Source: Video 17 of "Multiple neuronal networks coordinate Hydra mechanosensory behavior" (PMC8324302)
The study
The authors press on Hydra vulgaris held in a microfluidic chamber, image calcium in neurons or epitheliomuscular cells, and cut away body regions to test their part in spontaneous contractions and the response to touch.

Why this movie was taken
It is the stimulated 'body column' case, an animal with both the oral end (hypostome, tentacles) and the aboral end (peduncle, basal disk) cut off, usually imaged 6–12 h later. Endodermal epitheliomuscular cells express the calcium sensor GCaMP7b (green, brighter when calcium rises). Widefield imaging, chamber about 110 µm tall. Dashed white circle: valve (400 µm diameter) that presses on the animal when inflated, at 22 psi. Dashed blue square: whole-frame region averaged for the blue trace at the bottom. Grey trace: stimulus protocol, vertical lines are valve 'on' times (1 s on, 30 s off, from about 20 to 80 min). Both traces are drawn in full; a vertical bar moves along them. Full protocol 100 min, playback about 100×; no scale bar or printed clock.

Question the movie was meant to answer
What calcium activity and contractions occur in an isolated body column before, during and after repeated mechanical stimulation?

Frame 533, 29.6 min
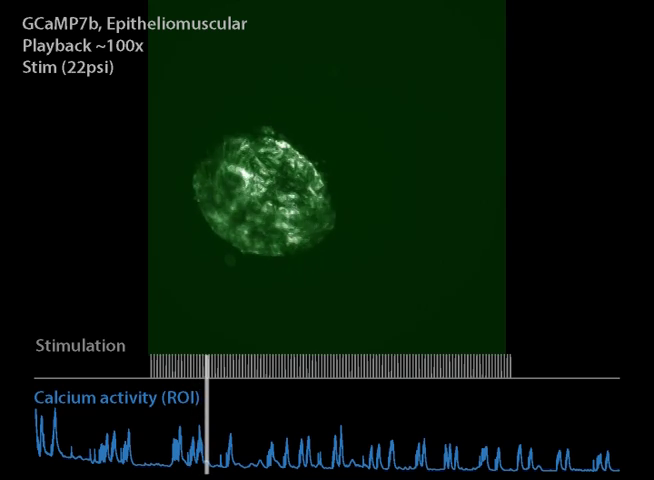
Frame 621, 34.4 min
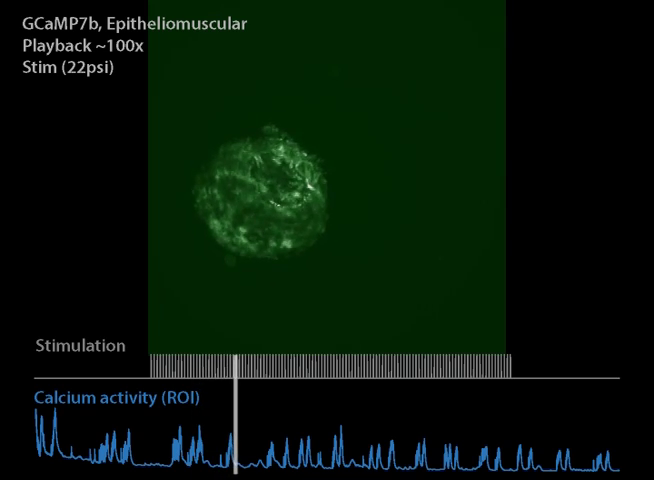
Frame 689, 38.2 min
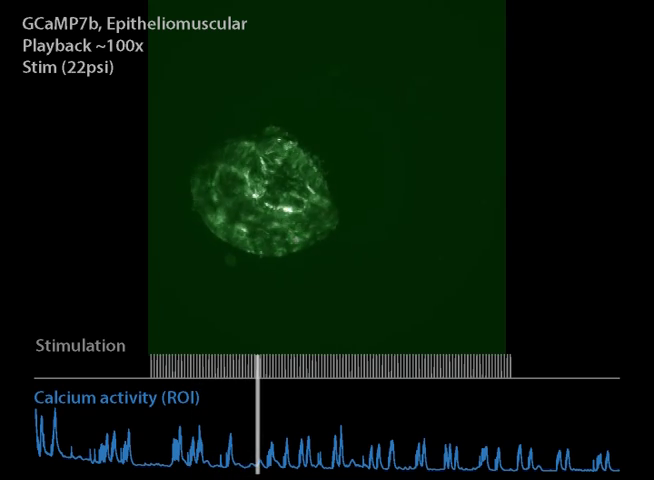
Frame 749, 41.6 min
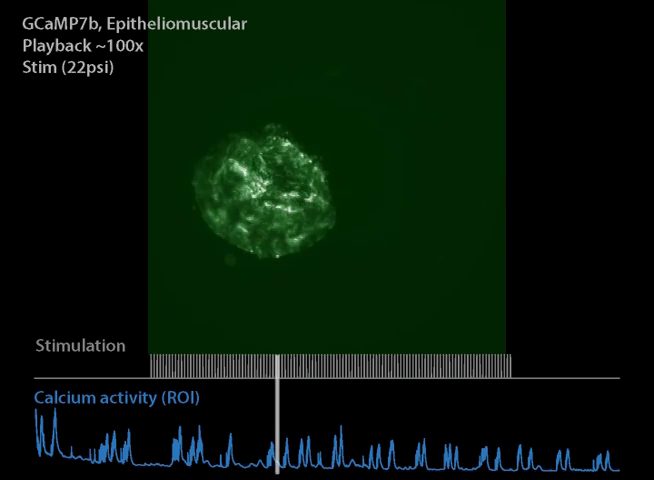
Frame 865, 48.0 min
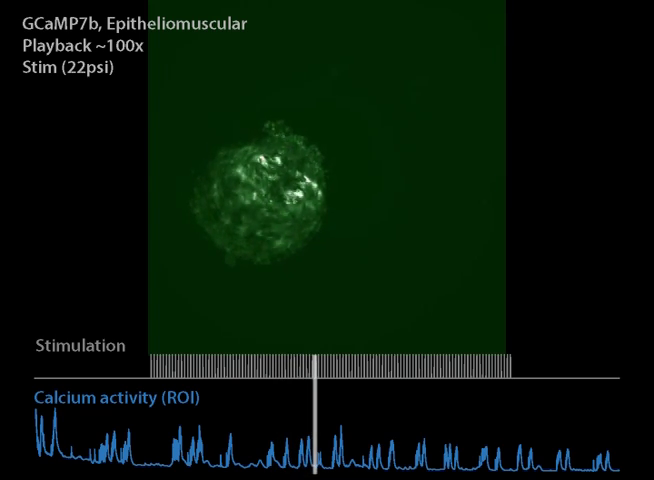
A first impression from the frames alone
The most strongly recruited endoderm and the dark ring overlap the pressed spot. Seen: the dashed valve outline at 0 to 3 min overlaps the place where the ring and its intense adjoining bands later sit (29.6, 41.6, 50.0, 63.6, 71.4 and 84.2 min). Judged against the 400 µm valve, the ring is somewhat smaller and offset toward the lower left. It remains faintly visible after pressing ends (100.0 min). The notes treat this region as a fold, cut end or favoured site without relating it to the valve. Inference: repeated pressing may have dented, thinned or sensitised the tissue there, giving local mechanical conditioning without one-to-one responses. Against this, an arc was already present before pressing (14.3 min), and this area was bright at 0.2 min and in other early surges.

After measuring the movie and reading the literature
Pressed spot overlaps a fold that came first
In one Hydra body piece pressed every 31 seconds, a dark ring and bright bands lie partly under the pressing valve, but a similar pattern was already there about ten minutes before the first press and shows no activity timed to the presses, so pressing is unlikely to have made it, although a slow strengthening remains unexplained.

Did repeated pressing shape or sensitise the part of this body column that later shows a dark ring and bright bands? The deciding experiments (valve moved, a second stimulated body column, depth imaging) are not available, so this rests on timing within one animal and weaker comparisons.

The overlap is real. The valve outline fits a 21-pixel circle, and the hole, roughly 170-210 µm wide, sits mostly inside it, about 125 µm to the lower left. The area is strongly recruited in surges but is not the strongest: it ranks about 0.8-0.9 among equal discs.

Timing speaks against pressing as the origin. Ring contrast is absent at 4-6 min but 0.31-0.58 in 7 of 7 calcium peaks from 9.1 to 18.9 min, all before the first press, and the median at 28.5-60 min is no higher, 0.51. The 13-20 min pattern correlates 0.89 with the late pattern, with no upward step at 20 min. The valve area's share of each surge was 1.90 before and about 2.0-2.2 later (13 versus 40 events, p=0.11).

Several measurements go the other way. Over all peaks, contrast is higher after 20 min (10 versus 31, p=0.009) and highest after pressing ends. Before pressing, the ring did not stand out against a search over other places (windowed rank 0.62; 0.95 at the end). Event share at 20-40 min lies above the pre-press interquartile range, and the hole itself was brighter at 20-40 min. Slow spreading and sensor loss could account for the late rise, but that is untested.

Folding at the press period found no modulation at ring or band, but did at the valve's opposite rim, only during stimulation. The test also detected presses in Videos 13 and 15, and not in the two unpressed files; it missed them at whole-tissue level in Video 5. Its null is therefore supporting, not decisive. The rim signal may be movement, since the authors measured the greatest displacement there.

None of 3 other stimulated movies develops a comparable lasting ring, though Videos 13 and 15 give weak, temporary in-valve scores, and in-valve tissue was already bright before pressing in 2 of 3.

The parts of the source paper read report whole-frame calcium and weak body-column touch responses; its contracted body-column image contains bright-edged dark ovals. Fig 3 supplements 4 and 5 were not opened. The nearest outside paper opened describes fixed strain-focus sites in regenerating fragments; a link is untested.

Verdict: overlap confirmed; conditioning not supported. A pre-formed fold under the valve is the likeliest reading, at about 70%.

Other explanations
1. Local denting or sensitisation by pressing, about 12%. For: overlap; later contrast higher (0.86 after pressing); 20-40 min event share above the pre interquartile range; hole brightness altered at 20-40 min. Against: pattern present in 7 of 7 peaks at 9.1-18.9 min; event share pre versus later p=0.11; no step at 20 min in patch correlation; no press-locking at ring or band; highest contrast after pressing stops; 0 of 3 other stimulated movies.

2. Valve or chamber optics, or tissue bulging under the membrane, about 10%. For: in-valve level high before pressing in 2 of 3 other stimulated movies (Video 13 rank 0.97-1.00; Video 5 0.84-0.97). Against: Video 15 low (0.14-0.33); ring not concentric with, nor the size of, the valve.

3. A lasting strain-focus or wound-closure site, about 8%. Compatible with a fixed place in a contracting fragment; no fibre or wound marker here.

Slow spreading (mask 13,600 to 16,800 px), bleaching and cell loss could raise contrast under any of these; not tested separately. Chance overlap of a ring-sized feature with the valve is roughly 20% by area (inference), so overlap is weak evidence.

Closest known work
PMC8324302 (source; opened in passages and figures): nearest; same preparation, weak touch response. No ring or local conditioning in the parts read.
PMC11925399 (opened in passages): regenerating Hydra fragments focus repeated strain and rupture holes at fixed actin foci. Same: a fixed special site in a contracting fragment without pressing. Differs: folded spheroids, ectodermal actin, no valve; identity with this ring is untested.
PMC7452734 (opened in passages): whole-body neural and muscle calcium under osmotic and other changes; no local pressing.
PMC8664257, PMC8049744: titles and openings only, not opened.
Searches on local pressing and habituation gave no match. Nothing is left as new about the ring; at most, an unproved press-locked rim signal.

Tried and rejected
First valve fit discarded, refitted in a check. Radial profiles showed no new ring at the valve radius when pressing began. Windowed ring search is biased to find rings, so fixed-position contrast was used, itself chosen after seeing late frames. Press period refined from 31.25 to 31.20 s. Single 1-s presses are not resolved. Limits of the press-phase test: at whole-tissue level it found no press peak in Video 5, a pressed whole animal (power 0.78), and little in the main movie (1.27), so a null at ring and band does not exclude a weak or irregular response. It did find peaks at about 31.2 s in Videos 13 and 15, and none in files 16 and 11. In Video 13 an off-valve area was also press-locked (p=0.016), partly because signals are normalised to tissue mean.

